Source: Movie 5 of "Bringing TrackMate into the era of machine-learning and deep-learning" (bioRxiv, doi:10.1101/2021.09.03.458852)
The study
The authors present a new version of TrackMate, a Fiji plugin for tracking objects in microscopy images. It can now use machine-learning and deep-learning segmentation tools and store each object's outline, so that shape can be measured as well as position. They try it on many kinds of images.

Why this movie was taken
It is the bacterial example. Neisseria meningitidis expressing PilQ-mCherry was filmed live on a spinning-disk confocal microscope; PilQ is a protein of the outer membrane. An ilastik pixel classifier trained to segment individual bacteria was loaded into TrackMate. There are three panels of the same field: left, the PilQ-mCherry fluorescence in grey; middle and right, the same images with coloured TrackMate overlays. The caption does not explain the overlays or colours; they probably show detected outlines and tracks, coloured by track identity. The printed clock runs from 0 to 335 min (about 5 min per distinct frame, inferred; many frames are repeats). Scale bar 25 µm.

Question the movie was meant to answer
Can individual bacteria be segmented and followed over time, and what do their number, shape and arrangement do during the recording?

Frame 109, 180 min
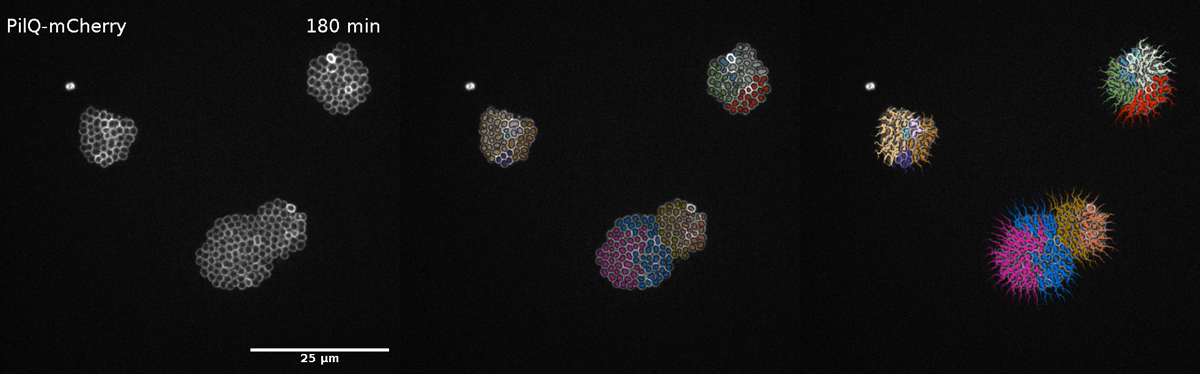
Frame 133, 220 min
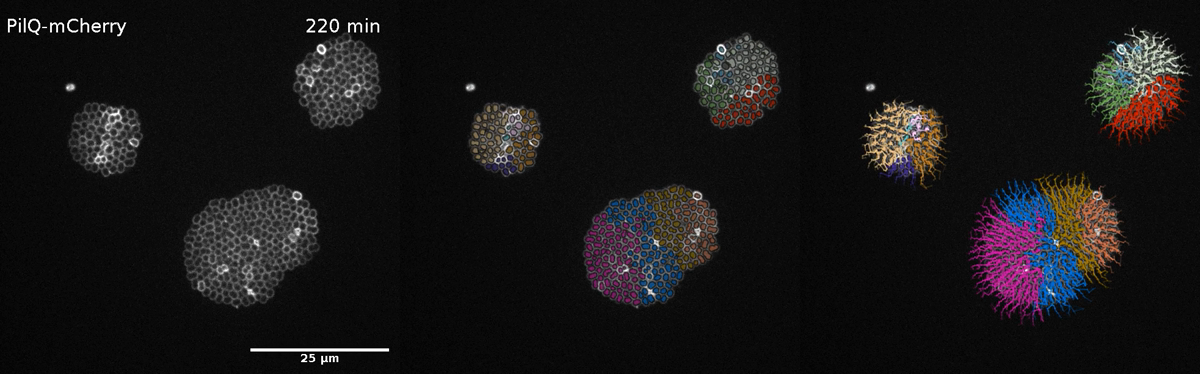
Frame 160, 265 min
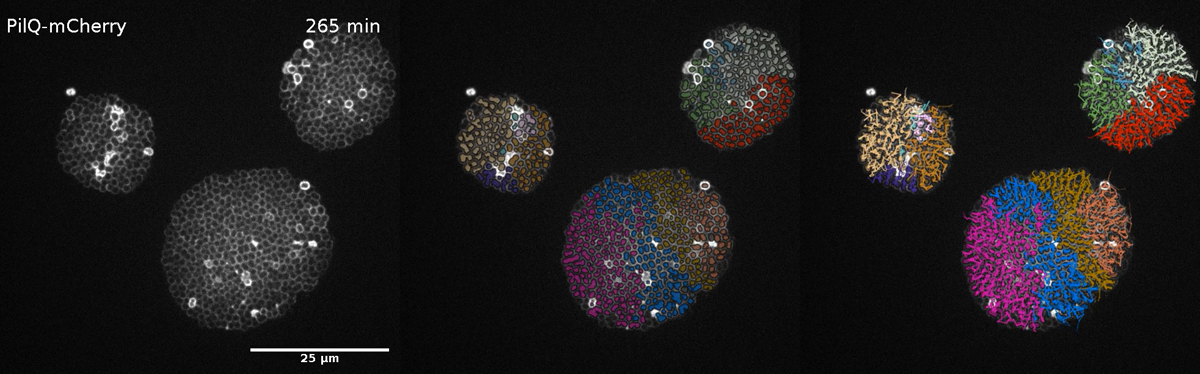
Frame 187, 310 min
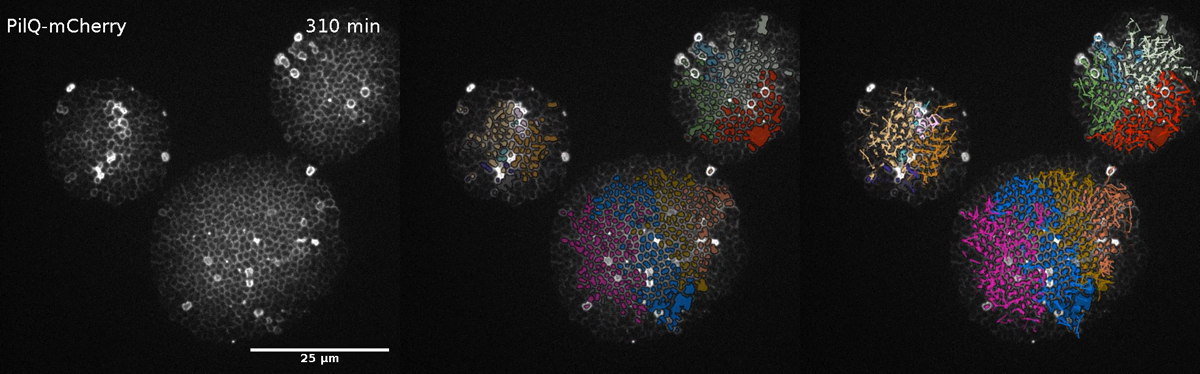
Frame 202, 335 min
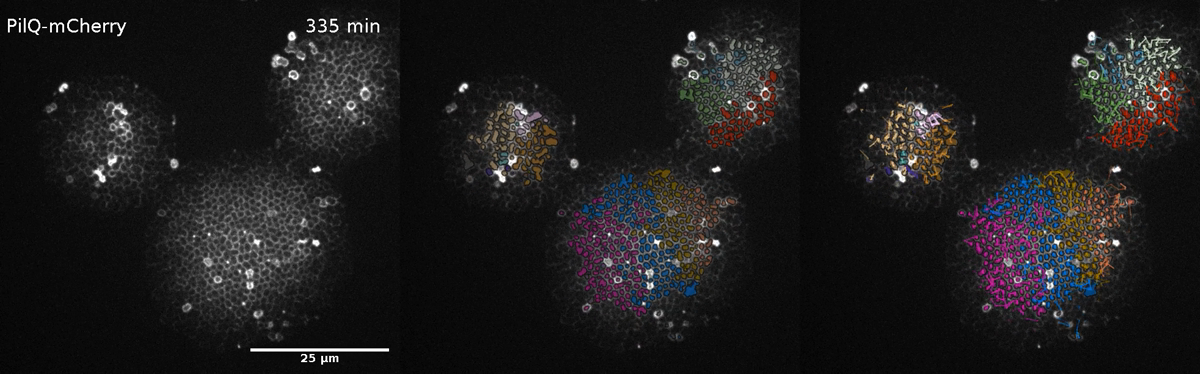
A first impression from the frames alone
Colonies of different sizes stop interior growth almost together while a similar rim keeps advancing. Interior cells spread until about 245 min. The joined mass then slows at about 250 min, and the two smaller colonies at about 260-265 min. If each colony starved itself on reaching a critical size, a twofold radius difference at an area doubling time of about 50 min should separate the onsets by roughly 100 min, not 10-15 min. Later the margins advance by a similar distance (about 2 µm from 265 to 310 min) whatever the colony radius. This suggests a field-wide trigger (shared nutrient or oxygen pool, or light dose) plus a local edge advantage. Why the edge escapes the trigger is unexplained.

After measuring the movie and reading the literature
Bacterial colonies stall together while edges keep growing
In one filmed field, all three meningococcus colonies, of quite different size, nearly stopped expanding in their middles within about 16-22 minutes of each other, while an edge band a few micrometres wide kept growing for almost an hour but dimmed, perhaps because a shared supply such as oxygen ran low.

What could not be tested comes first: there is no oxygen measurement, no z-stack and no second field. The pattern is measured in three colonies of one movie; the cause is inferred.

Meningococci grew into three flat colonies between an agarose pad and glass. Do their interiors stop together, and does the edge continue? In 3 of 3, yes. Local expansion was measured by optical flow, validated on synthetic dilations. Core arrest came at about 246-251 min in the largest colony, 262-271 and 262-273 in the others, across 15 region choices and three cut-offs. The spread, 16-22 min, is wider than first claimed, and the largest is always first. Core cells then hold position and shape: half-hour pattern correlation rises to 0.83-0.95. The smallest core also had an earlier dip at 205-220 and kept a residual rate, so its onset is least clean.

The areas were then about 590, 370 and 230 square micrometres. A critical-size rule would delay the others by about 30 and 65 min beyond what is seen, not 100, but it still fails for the smallest.

Size matters through depth. Expansion falls along a similar profile in each colony, from about 0.8 per hour near the edge to 0.1-0.3 at 6-8 micrometres at 275-290 min. At 4-6 micrometres the slowdown comes at 276, 286 and 291 min with overlapping intervals.

A second event accompanies it. Gain of total fluorescence falls in all three from 0.7-0.9 to 0.24-0.30 per hour over about 15 min, whatever the clipping, and is near zero by about 305; the upper colony was irregular in between. The rim kept growing and dimmed nearly as its material stretched, slopes -0.89, -0.91 and -0.78 where -1 is pure dilution. So most late rim dimming is dilution, with some residual signal gain and a small focus or gain component.

A shared pool running low, perhaps oxygen, fits: cells near the source outlast deeper ones. mCherry is known to saturate in biofilms as oxygen falls while biomass rises, and gonococcal colonies show oxygen-linked arrest moving outward and halting micrometres from the edge, earlier in larger colonies and denser culture. Edge escape is then expected.

Growth into a second layer remains the main rival. Frozen cells, steady brightness and the rim's signal drop argue against it as main cause, but only a z-stack could exclude it. Light damage predicts no edge sparing.

The source plots one lineage that stalls after about 262 min and does not discuss it. This is a new case of a known kind.

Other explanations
(1) Daughters leave the plane (second layer): known at a critical colony area on agarose (PMC4208374). FOR: one bright J doublet looks end-on from about 245 min (by eye); J's core 20th-percentile signal rises about 10% from 210 to 285; largest colony first; no z-stack to exclude it. AGAINST: J's core brightness then stays flat for 50 min and C's falls, patterns stay fixed, and it does not explain the shared signal drop in the spreading rim. About 15% as main cause; partial contribution possible. (2) Cumulative light damage: predicts field-wide onset but not depth dependence or edge sparing; about 5%. (3) Purely local critical-size starvation: contradicted by C's timing; about 5%. (4) Another nutrient, IPTG or an inhibitor pool: explains arrest but not directly the reporter drop unless synthesis also falls; about 20%, inside the 70%. (5) Focus or gain artefact: jitter at 285 and 295 min and extra rim dimming at 285-300 show a component; normalising to J's core leaves the dilution slopes unchanged (-0.90, -0.93, -0.79), and focus cannot freeze the core. About 5% as main cause. (6) Rim spreading without division: area per detected rim cell rises only 1.5 to 1.8 um2 (J) and 1.7 to 2.1 (C) while material stretches about twofold; counts in the dim rim are rough and U was not counted.

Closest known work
Nearest: PMC9847958 (opened, passages), N. gonorrhoeae spherical colonies: a shell starts at the centre, moves outward, halts several um from the edge, growth ceases behind it; attributed to oxygen (nitrite prevents it); delay shortens with colony size and overall cell density. Same: genus, inside-out arrest, growing outer band, largest first, shared-density dependence. Left as new: flat meningococcal colonies on agarose, near-matched depth profiles across three sizes, and the reporter drop in a still-growing rim. PMC6037777 (opened, passages): GFP and mCherry saturate in E. coli biofilm as oxygen falls, mCherry first, while biomass rises; same as the rim dilution, other organism and scale. PMC4208374 (opened, passages): E. coli on agarose slows planar growth when a second layer forms; the mechanical rival. PMC12106844 (opened, passages): E. coli radial expansion set by a peripheral monolayer. Nine searches found no matching meningococcal time-lapse report (e.g.).

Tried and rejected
Threshold outlines merged colonies late, so edges were taken along rays and growth by optical flow. Masked totals lose dim rim late, so they were redone in fixed sectors without masks at three clip levels; this softened 'signal stops in 5-10 min' to 'falls to about a third over about 15 min, near zero by about 300'. 'Exact inverse proportion' was likewise softened: J and C slopes exclude -1. Half-times at 6-8.5 um were undefined for U and C, so matched-depth onset rests on 4-6 um. J edge advance by direction was not used. Within J, SW and NE regions slow at 250, 5 min after the middle, favouring geometry over founder lineage, but the regions overlap.

